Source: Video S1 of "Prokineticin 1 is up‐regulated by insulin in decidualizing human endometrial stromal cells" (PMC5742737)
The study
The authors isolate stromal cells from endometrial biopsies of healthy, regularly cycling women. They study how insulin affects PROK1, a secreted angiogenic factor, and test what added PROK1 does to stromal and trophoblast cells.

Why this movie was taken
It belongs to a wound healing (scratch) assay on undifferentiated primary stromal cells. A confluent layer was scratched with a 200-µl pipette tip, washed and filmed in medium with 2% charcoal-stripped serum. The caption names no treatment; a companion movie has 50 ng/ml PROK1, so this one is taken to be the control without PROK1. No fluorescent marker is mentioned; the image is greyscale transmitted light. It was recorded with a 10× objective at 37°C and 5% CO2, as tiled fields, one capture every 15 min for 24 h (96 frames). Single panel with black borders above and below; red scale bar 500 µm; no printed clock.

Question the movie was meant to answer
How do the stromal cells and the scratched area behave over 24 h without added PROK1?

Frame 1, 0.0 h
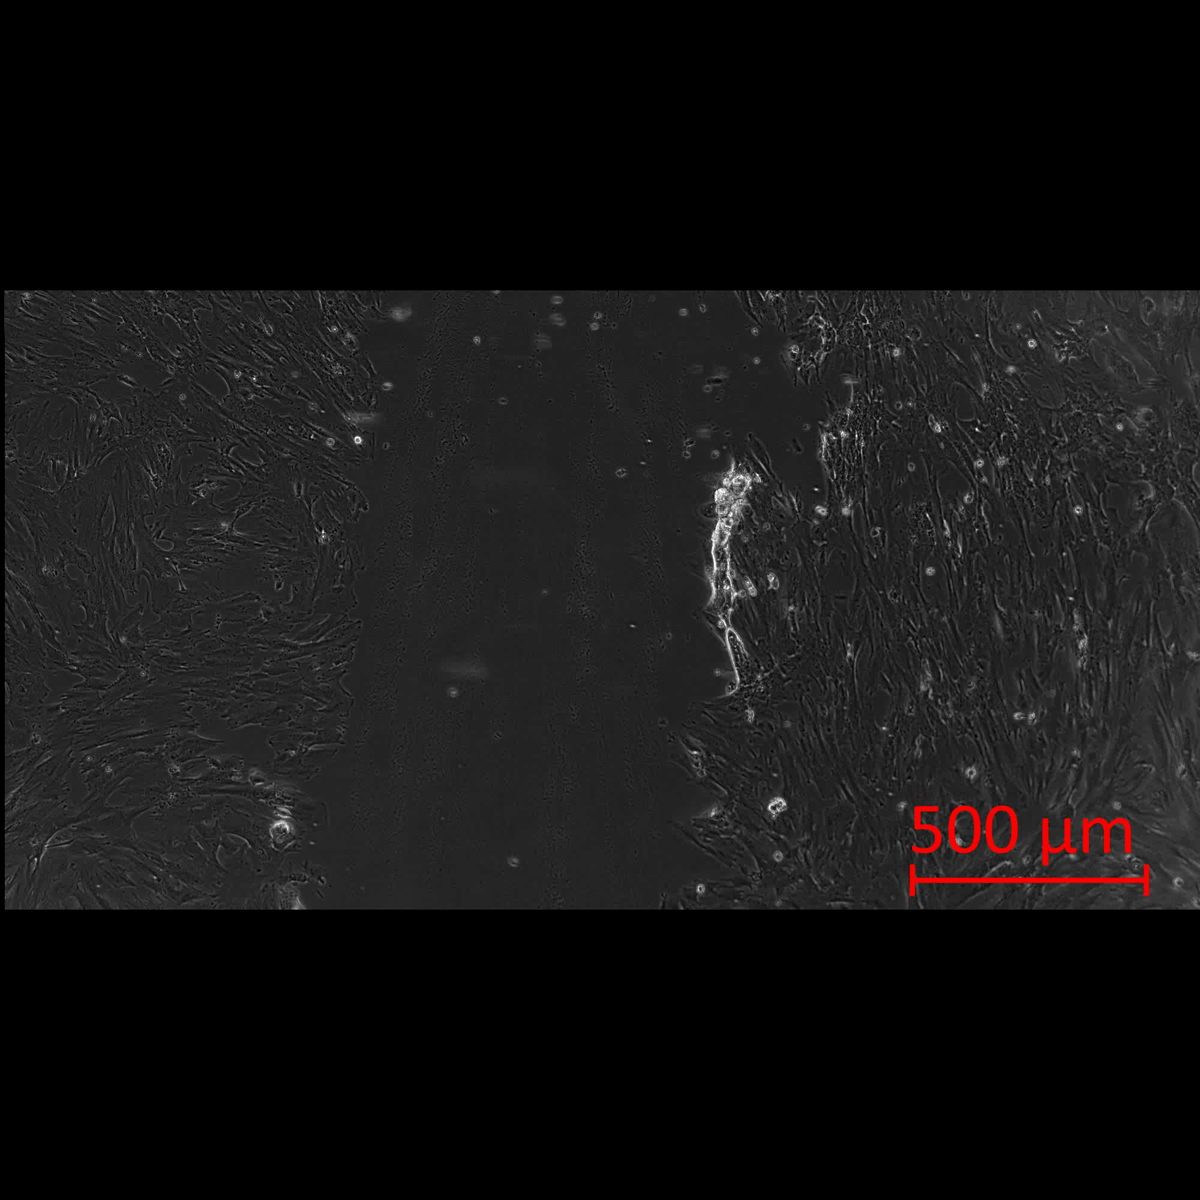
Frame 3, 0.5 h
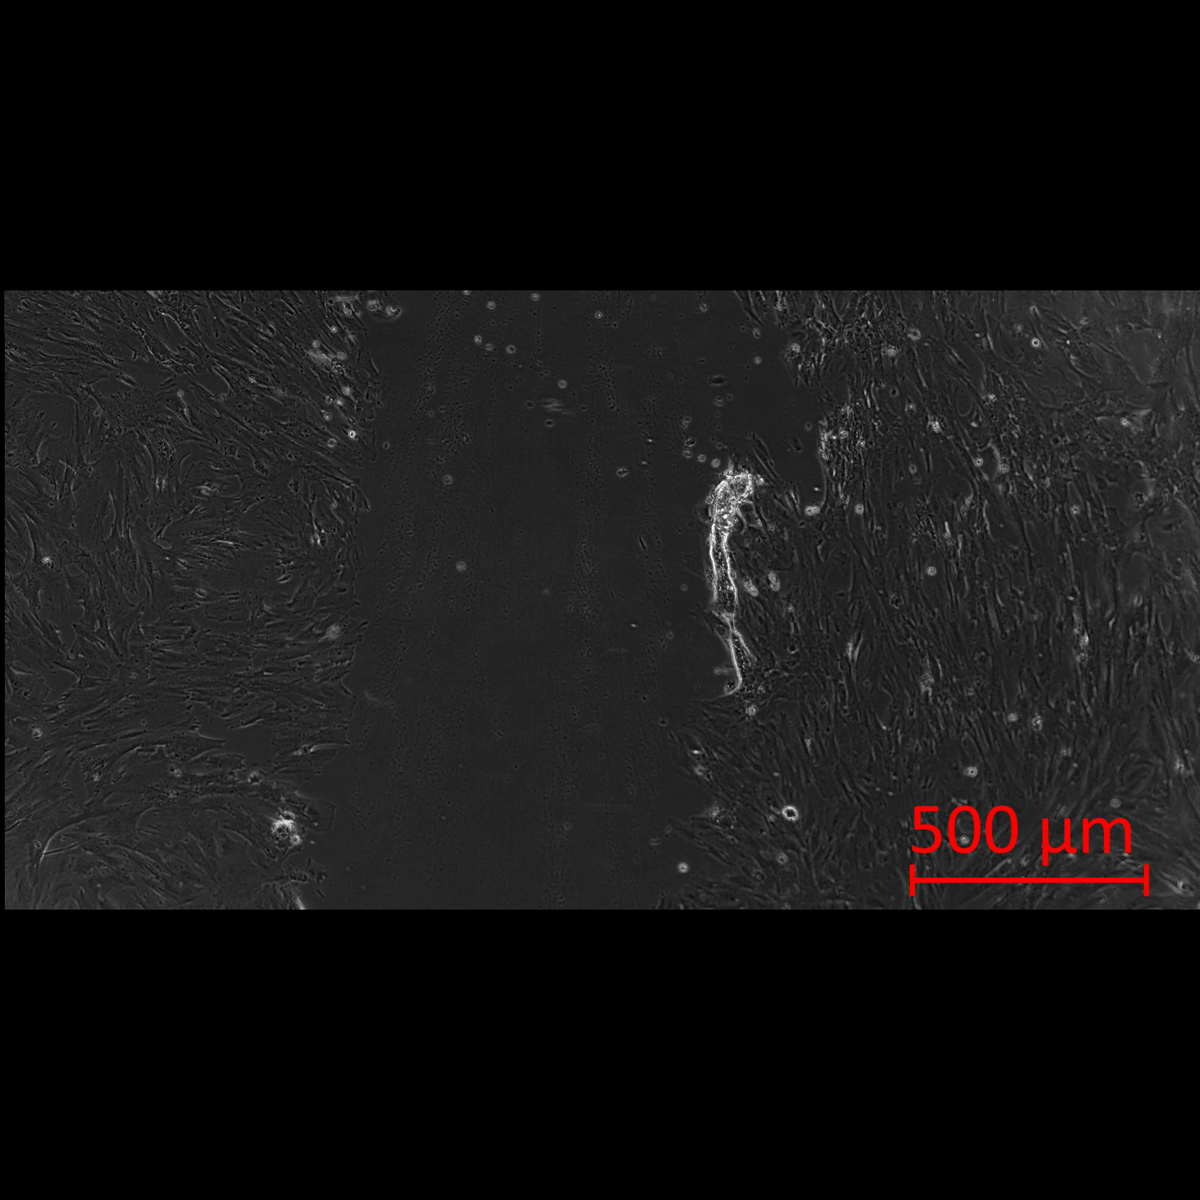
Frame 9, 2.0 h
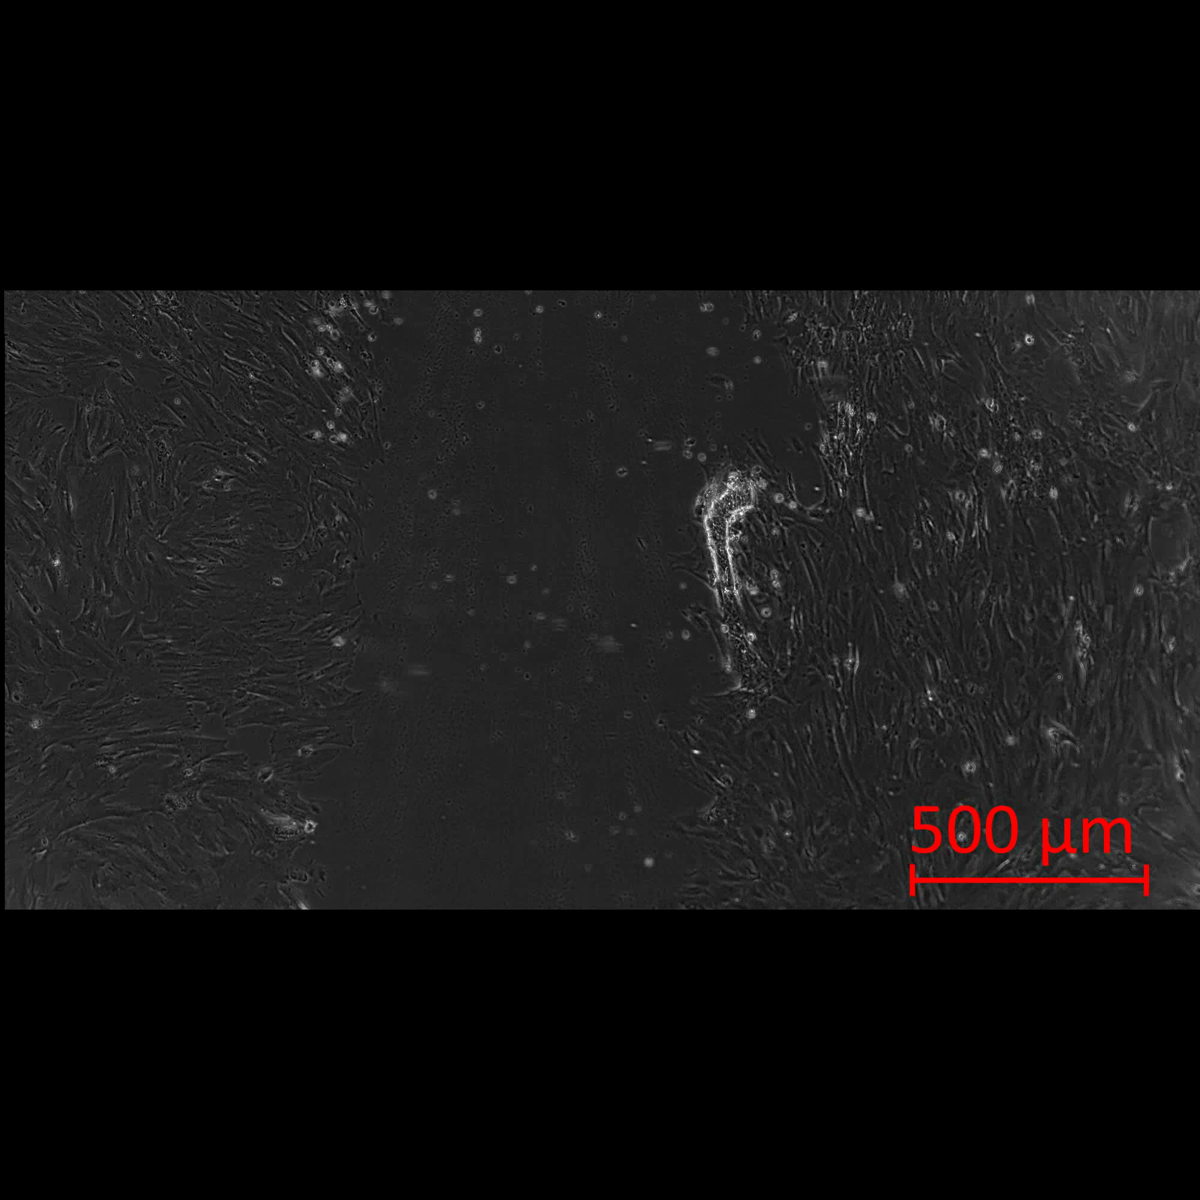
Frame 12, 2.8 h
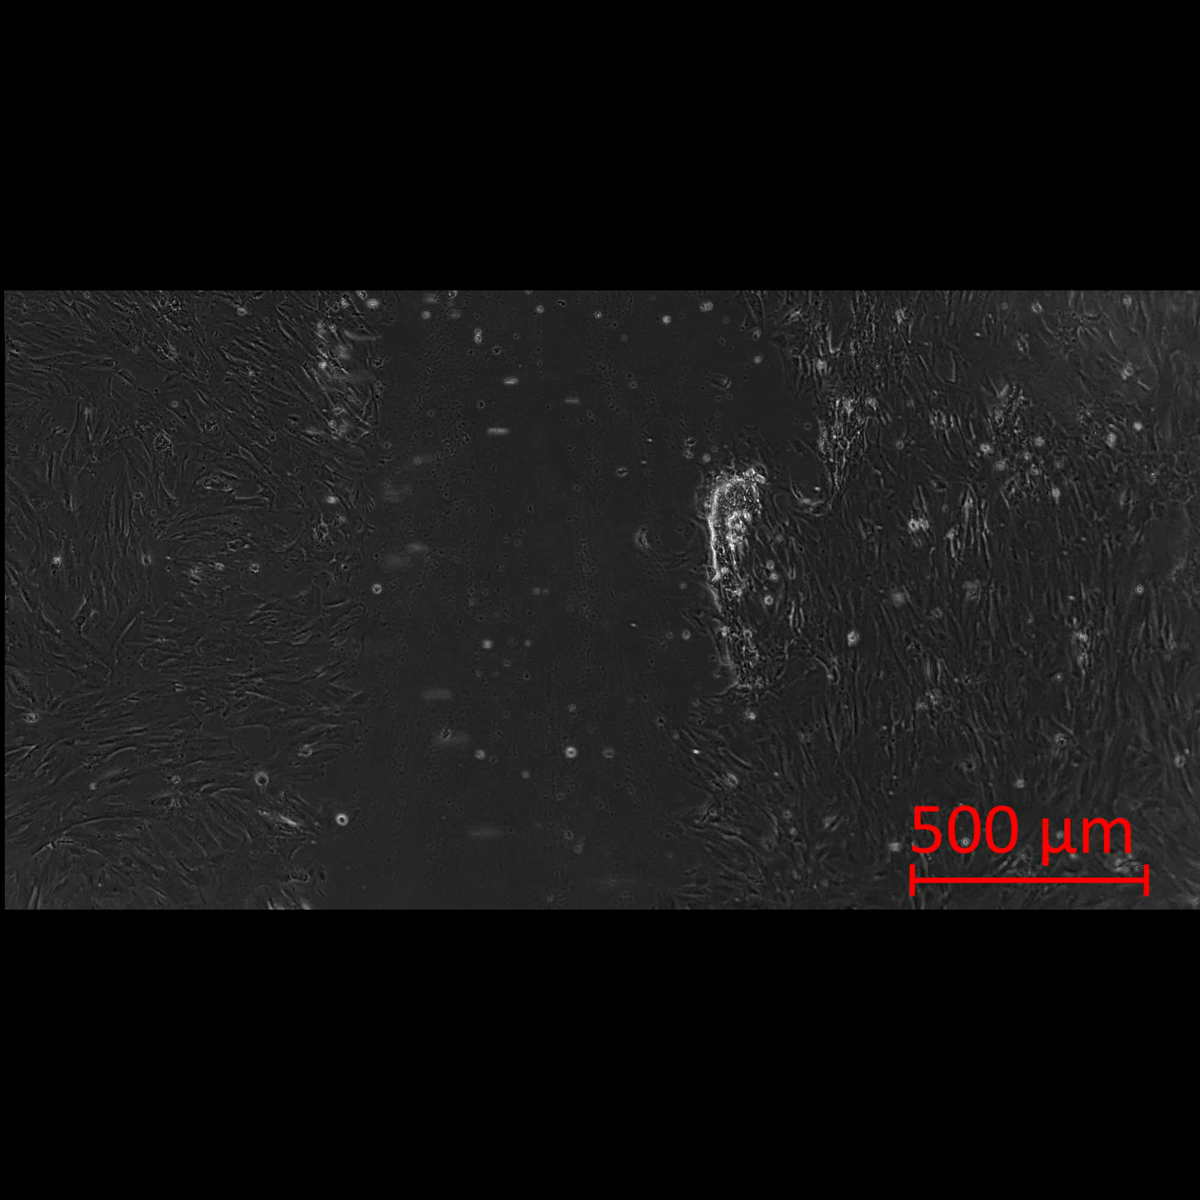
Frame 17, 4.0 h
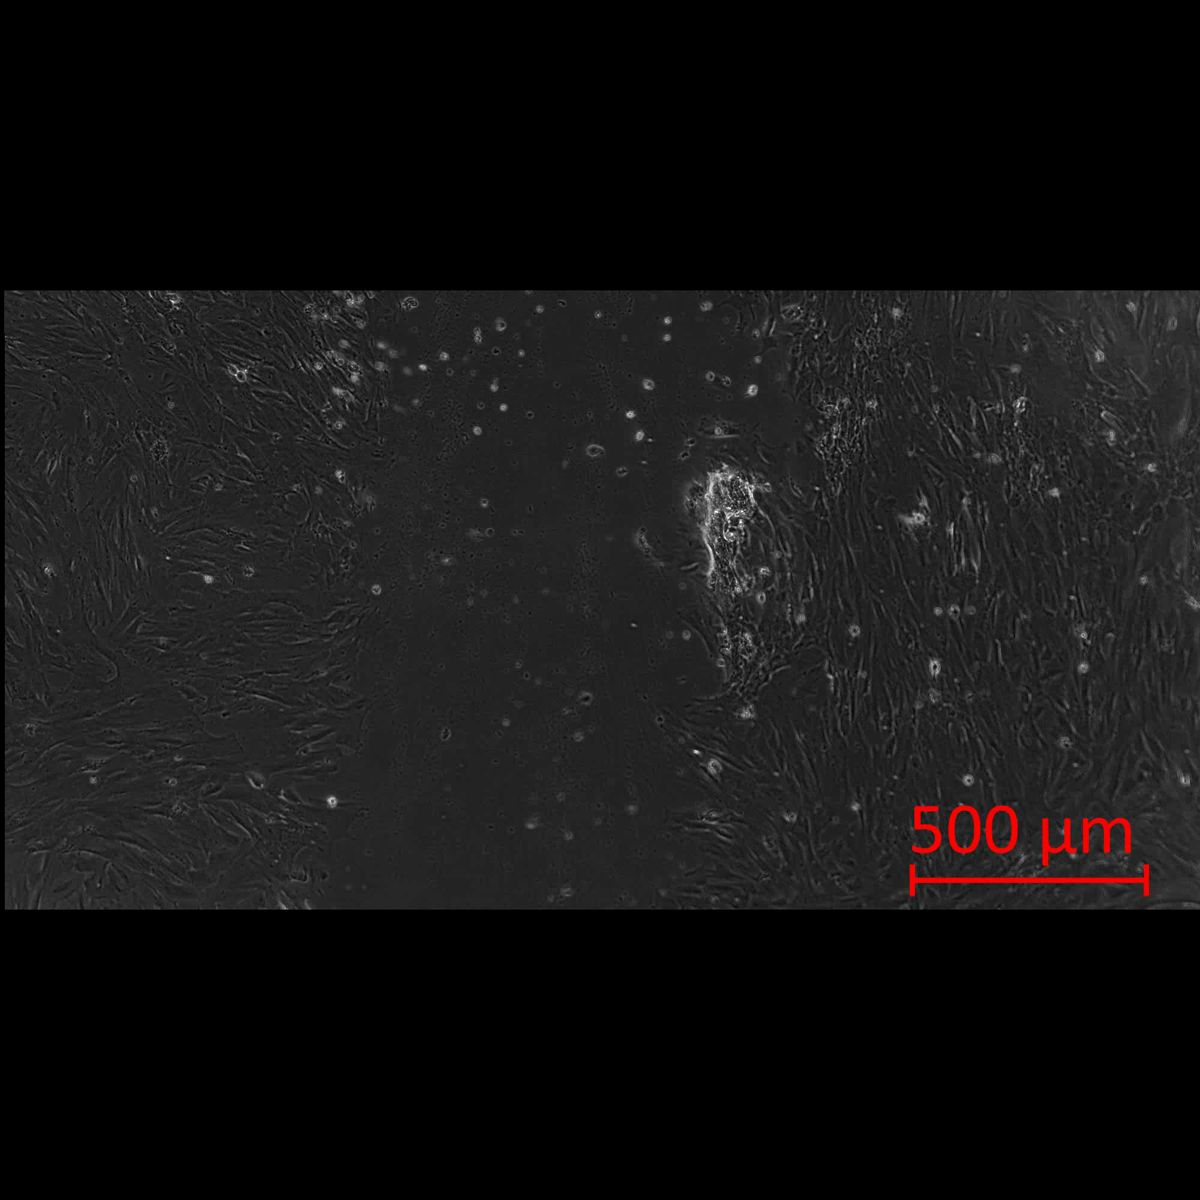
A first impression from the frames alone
The margin that began parallel to the wound travels farther, and the two margins partly swap cell orientation. Seen: at 0 h many cells in the sheet opposite the flap point toward the gap, while flap-side cells run mostly along it. By my rough reading of the contact sheets, the flap side then advances about 250 µm and the opposite side about 150 µm. Flap-side edge cells become oblique or gap-pointing, including below the flap. Several edge cells opposite come to lie along their margin in arcs, especially from about 13.6 h. Inference: starting alignment does not predict which side closes. Edge cells may reorient as they invade, and cells already packed side by side and facing the gap may be held back by neighbours or by the swirl behind them. The background and notes expected the parallel side to be delayed. Flap-derived cells, unequal edge damage and the single field are confounders.

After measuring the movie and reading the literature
One scratch edge gains more beside torn cells
In one scratch of uterine stromal cells, one side covered somewhat more ground than the other, mostly beside a torn, folded stretch of its edge, and neither the cells' starting direction nor the tearing can be shown to be the reason.

No measurement here can separate starting alignment from damage: in this single wound, the margin that began parallel is largely the margin that was torn. Cells from the folded flap were not followed, and no matched replicate is available.

The reader saw the flap-side margin travel farther and the two margins partly swap cell orientation. The first is seen, but smaller than stated. By frame 93 the flap side had gained 226 µm of covered width and the opposite side 177 µm, with the flap side ahead in 9 of 11 strips. The mean excess is 102 µm beside a torn void, 48 µm beside the flap and 9 µm below both. This pattern suggests uneven scratching, but is not decisive: it is weak at frame 49, and a test that respects neighbouring strips ranks it only 3rd of 11.

The source paper reports total closure only. Its Figure 4B outlines what appears to be the same wound over a taller field. Read by eye, the flap side leads in 4 of 4 rows at the void and flap but in only 5 of 10 rows well above them. Against a purely local cause, the PROK1 wound, with no flap seen, also favours its right side: 7 of 11 strips in the movie and 15 of 18 rows in the figure. I therefore put local damage at about 50% and ordinary or shared side-to-side variation at about 35%.

The orientation swap holds in part. Beside the flap, parallel edge tiles fall from 16 of 21 to 1 of 21. Below the flap, only 5 of 18 were parallel at the start, so the flap-free margin never fitted the description. Opposite the flap, the top strip turns parallel, while the bottom strip, the clearest gap-pointing one, stays gap-pointing. In fixed strips of the original sheet, 5 of 5 left edge strips turn by 8 degrees or less, but 4 of 5 right edge strips turn by 16-26 degrees, two of them toward parallel. This is not a mutual exchange.

Does starting alignment predict advance? Pooled strips hint that parallel ones gain more (rho 0.42, p=0.054), but neither side alone does so significantly, and the PROK1 movie gives the reverse (-0.46, p=0.03 on correlated strips). The reverse is what the nearest opened paper would suggest: fibroblast wounds on aligned fibres close faster along the cells' long axis. Jamming by neighbours or a swirl is untested.

What remains is a modest asymmetry in one unevenly made wound. Whether self-organised alignment matters needs many clean wounds with orientation measured first.

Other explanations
1) Ordinary side-to-side variation or a side bias shared by both wells. For: S2 and its Fig 4B panel also favour right without a flap seen (7 of 11; 15 of 18); strip gains range 92-256 µm left and 101-327 right in S1; cyclic-shift rank 3 of 11. Against: near equality above the void in the control Fig 4B. About 35%.
2) Parallel starting alignment favours, or does not hinder, advance. For: S1 pooled rho +0.42, p=0.054, n=22 strips. Against: within sides none is significant (left -0.20, p=0.56; right +0.45, p=0.16); right-left cos difference vs gain difference -0.16, p=0.63; without the damaged strips -0.21, p=0.45; S2 reverses, -0.46, p=0.03. These tests are weak and do not exclude an effect. Orientation in the upper part of Fig 4B was not measured. About 10%.
3) Gap-facing cells on the left jammed by neighbours or by the swirl. Against: gap-pointing left rows 336-504 gained 155, 190 and 219 µm, within the range of other left strips. For: the left edge flow is lower than the right (17-51 vs 64-79 µm), though in S2 there is no such consistent difference; flow underestimates. No direct test. About 4%.
4) Drift, tiling or focus artefact. Against; 5-frame averages. About 1%.

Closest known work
Nearest opened: PMC5218412 (passages). Fibroblasts on aligned nanofibres close circular wounds in an elliptical way, read by its authors as faster migration along the cells' long axis. Same: links alignment to direction of closure. Differs: alignment imposed by the substrate, and opposite in sign to the reader's claim. Left as new: only the untested question whether self-organised alignment on plain plastic predicts advance per margin.
PMC9794538 (passages): structure-tensor orientation in 3T3 scratch wounds, cells orienting toward the margin after red light; no comparison by starting alignment in the passages read.
PMC7996888 (passages): left and right fronts extracted separately in phase-contrast scratch movies; no orientation measure in the passages read.
Abstracts only: PMC3504005, silk topography slows epithelial sheets across the edge; PMC8478414, radial alignment at the boundary of confined fibroblasts.
Seven searches on this topic found no direct test; that is not proof of absence.

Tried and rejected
Contiguous-gap mask failed as debris filled the gap; replaced by 50% coverage edges at three thresholds and covered-width gain. Edge position rejected as primary because single long cells move it. First optical-flow run returned nothing; the half-resolution rerun passed a 2-px shift check but is far below front travel, so a lower bound only. Gap-only registration failed for S1; whole-frame used. Structure tensor checked on synthetic stripes.
My first draft said the sheets keep their axes; the recount showed 4 of 5 right edge strips rotate 16-26 deg, so it was withdrawn. It also put local damage at 75%; cut to 50% after the cyclic-shift test and the right bias in the PROK1 figure. "Artefact" here means confounding by the scratch and a single field, not an imaging fault.

